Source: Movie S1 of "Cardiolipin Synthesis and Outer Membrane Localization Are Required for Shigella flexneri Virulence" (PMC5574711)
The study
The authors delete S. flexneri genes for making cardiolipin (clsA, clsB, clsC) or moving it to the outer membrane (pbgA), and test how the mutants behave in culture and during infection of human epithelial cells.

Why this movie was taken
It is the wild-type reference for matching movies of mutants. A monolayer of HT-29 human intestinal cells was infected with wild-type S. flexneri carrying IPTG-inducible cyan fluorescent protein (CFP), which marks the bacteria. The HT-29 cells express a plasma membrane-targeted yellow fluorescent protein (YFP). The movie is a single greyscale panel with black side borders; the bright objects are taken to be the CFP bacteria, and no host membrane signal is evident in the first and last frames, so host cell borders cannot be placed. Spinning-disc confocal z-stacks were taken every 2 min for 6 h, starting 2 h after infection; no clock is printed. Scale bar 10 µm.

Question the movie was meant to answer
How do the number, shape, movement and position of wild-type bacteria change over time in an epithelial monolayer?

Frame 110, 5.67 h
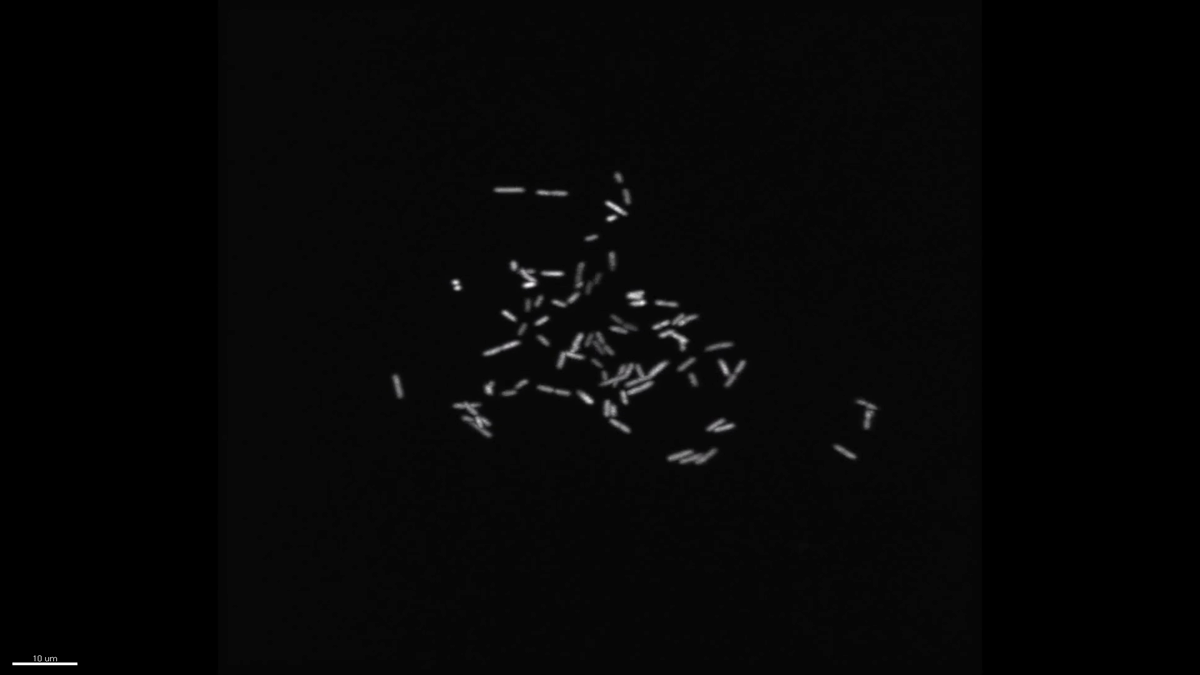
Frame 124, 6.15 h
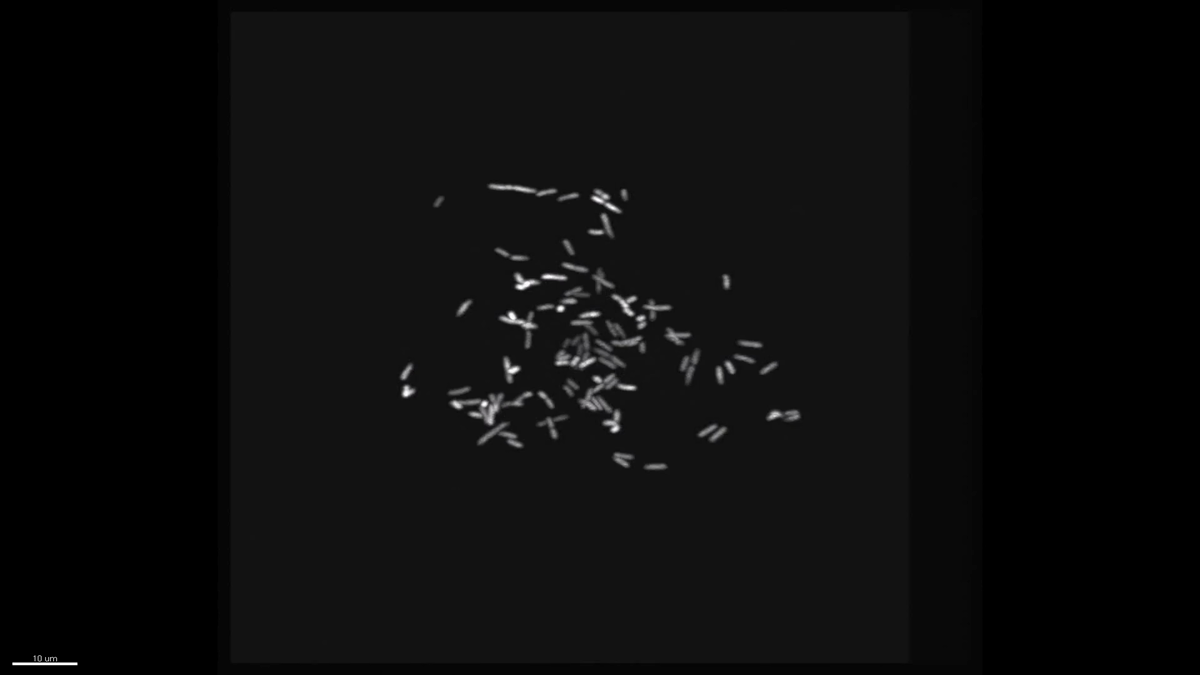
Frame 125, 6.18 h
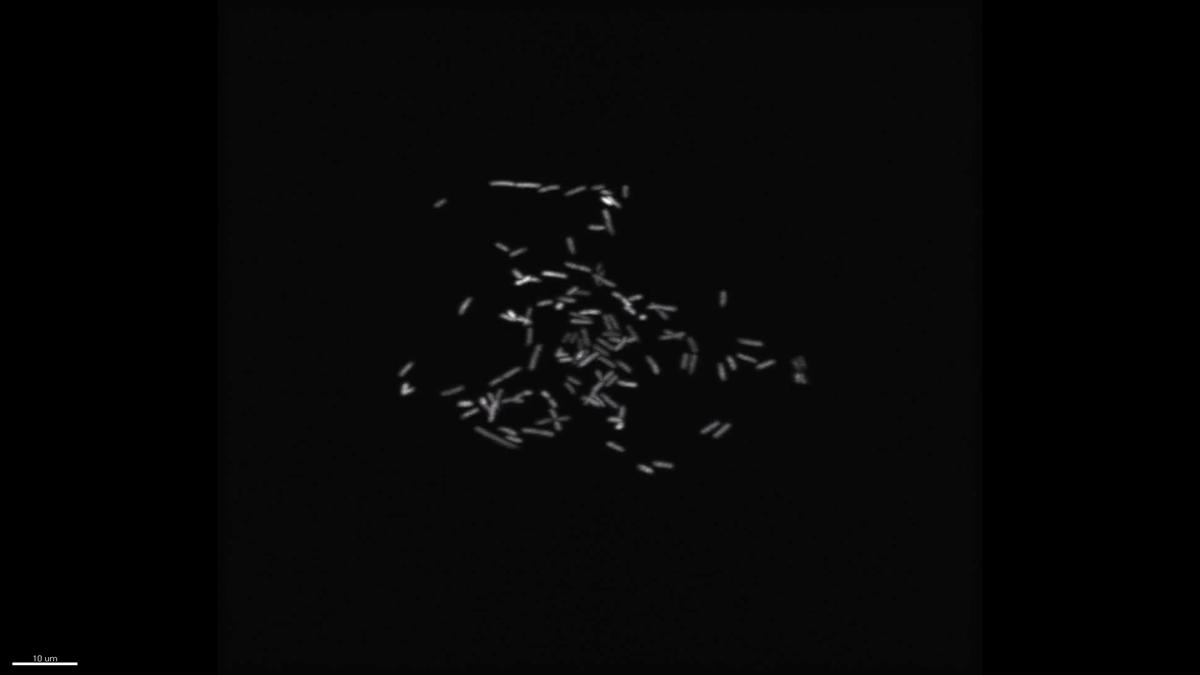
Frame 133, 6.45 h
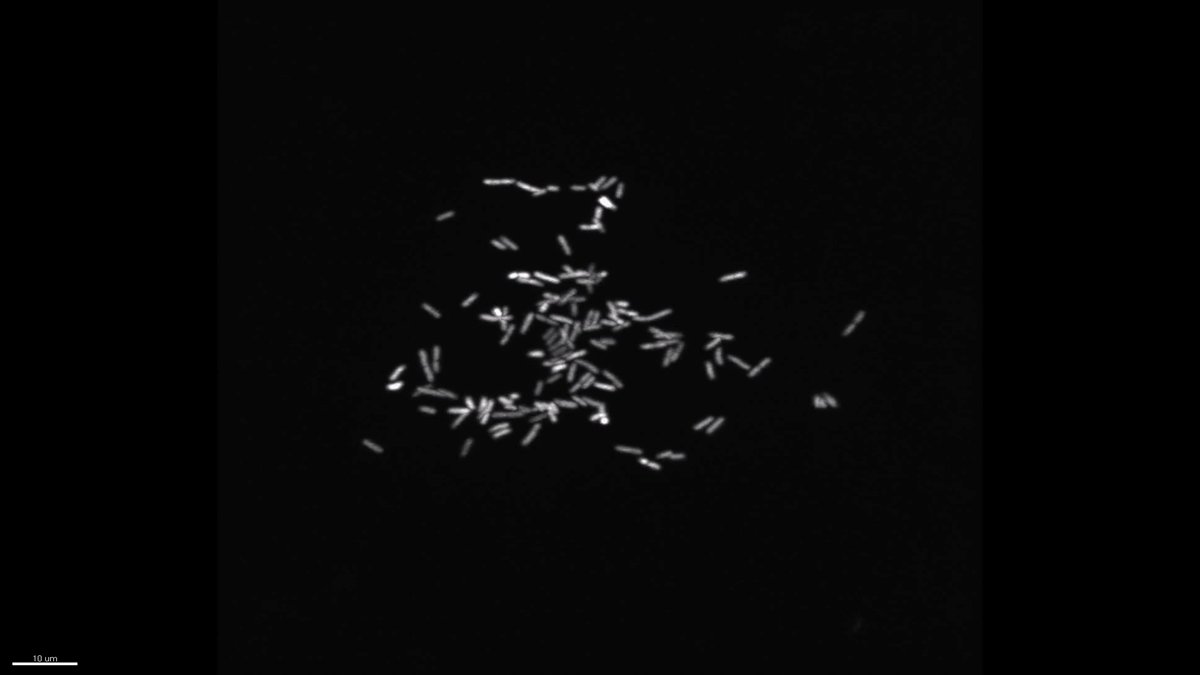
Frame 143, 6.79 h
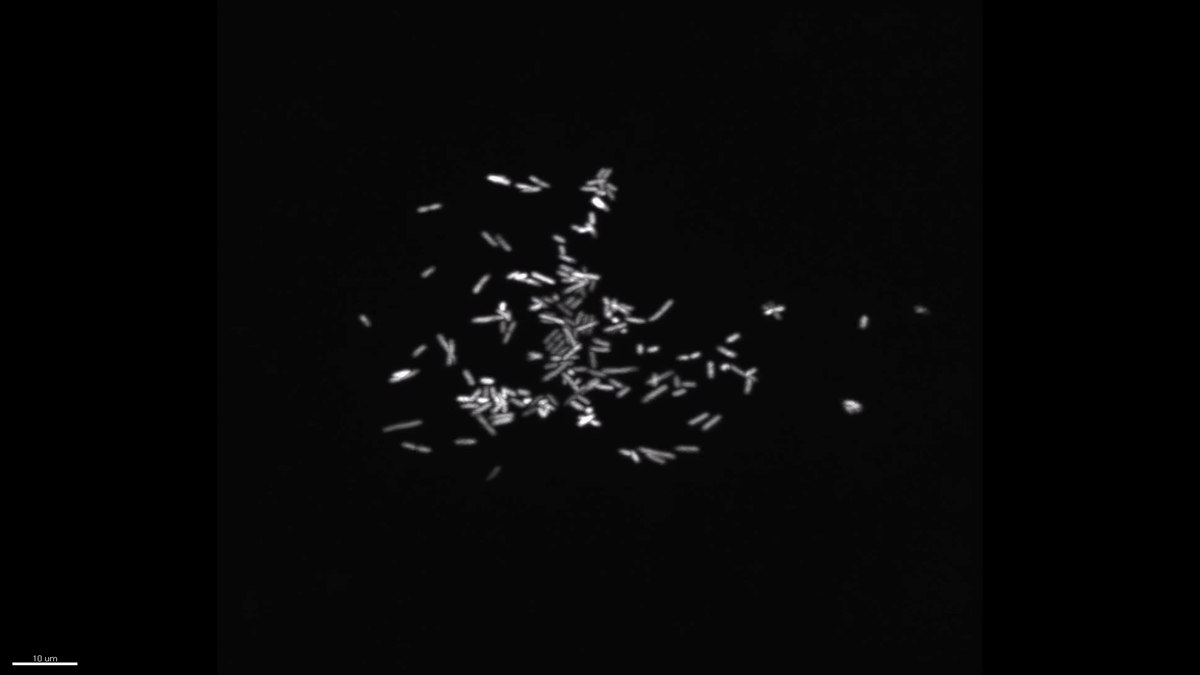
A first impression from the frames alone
A parallel pair of rods neither grows nor moves for up to about 2.6 h while neighbours multiply. Seen: two rods of about 3.5 µm lie parallel at almost the same site from 6.15 to 8.00 h. The contact sheets show a very similar pair there from about 5.40 h, earlier than my notes stated, though the earliest link is less secure. They neither lengthen, divide nor scatter, while the visible population rises several-fold and rods around them come and go. Established: genetically identical bacteria can enter growth arrest, and host septins, ubiquitin or vacuoles can hold cytosolic Shigella. Inference: arrest arose around one division and both siblings share it, so it may be inherited or imposed by a shared local environment. A non-growing subset in an otherwise fast wild-type infection would matter for survival under antibiotics and for comparing mutants.

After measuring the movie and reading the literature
Two sister Shigella stop growing amid dividing neighbours
In one filmed patch of wild-type Shigella in human gut cells, two probable sister bacteria settled side by side, grew for about an hour, and then almost stopped growing for over two hours without dividing while nearby bacteria still grew and divided.

What cannot be tested comes first. The movie shows no host borders, septins, vacuoles or viability signal, and no unbiased set of sister pairs could be counted. The cause of arrest is open.

The pair itself is real: one pair, both rods, in one movie. They meet at frames 96-98 and are followed to the last frame; they are never replaced and never divide. There are no duplicate frames.

Measurement changes the story. The rods were not always inert. They lengthened from about 2.0-2.4 to 3.0 µm, at about 0.5 per hour, until about 5.74 h for one and 5.80 h for the other, with overlapping intervals; afterwards they managed 0.03-0.04 per hour. That is less than 10% in 2.2 h. A neighbour lengthened by at least a fifth in 12 min with the same fit, then divided. Even before stopping, the pair grew more slowly than the focus as a whole. They also drift by 2.5 µm, independently of another slow rod. Active movement ended about half an hour before growth. The rods are probably sisters: a constricted rod at frame 82 gives two that part by about 7 µm and come back together.

How general is it? Movie S1 has two further candidate pairs, each seen to arise by division. One is flat, although only one member could be fitted independently; in the other, one member still grows slowly by the stricter fit. Two slow single rods have no established arrested partner. Late isolated tracks are mostly slow, 17 of 25, but the tracking favours static rods. No pair was found in three other movies; clsA has one arrested single rod, the vpsC candidate still grows, and pbgA is unreadable.

The best reading, inferred, is a shared local condition within a slowing focus. Stopping together an hour after birth, once reunited, fits that better than a state fixed at division, but place and ancestry are confounded. Death, septin restriction, a vacuole and a failing host cell all remain possible.

The source text calls the wild type rapidly dividing and motile; Fig 5 shows low-magnification foci and Fig 6 clsA bacteria. The nearest paper opened shows that septin cages restrict Shigella proliferation; related work shows slowed elongation, active septin-associated bacteria and filmed arrest of cytosolic Salmonella. What is left as new is the timing in one pair: a new case of a known kind.

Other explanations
Mechanisms 1-2 are forms of the local class; percentages are overlapping judgements.
1. Septin cage or other cytosolic restriction, about 20%. For: septins restrict Shigella growth. Against: no label; septin-associated Shigella can stay metabolically active; the clsA mutant also has one arrested rod, although cardiolipin promotes septin recruitment (abstract).
2. Failing host cell or unresolved vacuole or protrusion, about 25%. For: paired stop. Against: mobile rods pass close by; borders unseen.
3. Death, about 15%. For: flat length and brightness. Against: shape and CFP kept for over 2 h and slow lengthening; not excluded.
4. Inherited or stochastic dormancy, about 10%. For: probable sisters with overlapping stop times. Against: both grew 40-50% first; ancestry and place are confounded.
5. Phototoxicity, nutrient or culture limits as a contribution, about 25%. For: late slowdown. Against: neighbours divide under the same light.
6. Artefact, about 3%. Against: frame-level continuity, no duplicates, constant width, growing control.

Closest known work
Nearest opened: PMC4931556 (EMBO Rep 2016, passages): SEPT7 cages restrict proliferation of cytosolic S. flexneri, tested with IPTG-inducible fluorescence in HeLa cells. Same: some wild-type bacteria fail to proliferate. Differs: septin-labelled; no lineage or length tracks in the passages read. New here: the timing, in one pair, of growth, loss of movement and near-simultaneous stop.
PMC13732209 (PNAS 2026, passages): septin binding reduces Shigella elongation and triggers tolerance. Differs: elongation measured with purified septins.
PMC12507436 (eLife 2025, passages): septin-associated Shigella show DNA and protein synthesis like unassociated ones. Differs: fixed cells; speaks against equating cages with dormancy.
PMC5097160 (Nat Commun 2016, passages): time-lapse of host-cell subpopulations that stop cytosolic Salmonella before death. Differs: species, no sister tracking.
PMC6299245 and PMC10582909: abstracts only; cardiolipin and septins; persistent antibiotic-tolerant Shigella in zebrafish.

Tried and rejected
First crops were misplaced and corrected. Unbounded fit diverged. Hand-started fits at frames 98-100, 103, 106 and 108 let one rod capture the other and are not used. Frozen frames, replacement, stage drift and uniqueness of the pair were rejected. A paired test on rod (715,372) failed: its neighbour shortens from 2.0 to 1.25 µm and brightens, as tilting would do, and the rod's own rate differs by method (0.00 by box, 0.11 +-0.02 by capsule). CFP build-up was not usable as an activity test because of display flicker and 8-bit export.

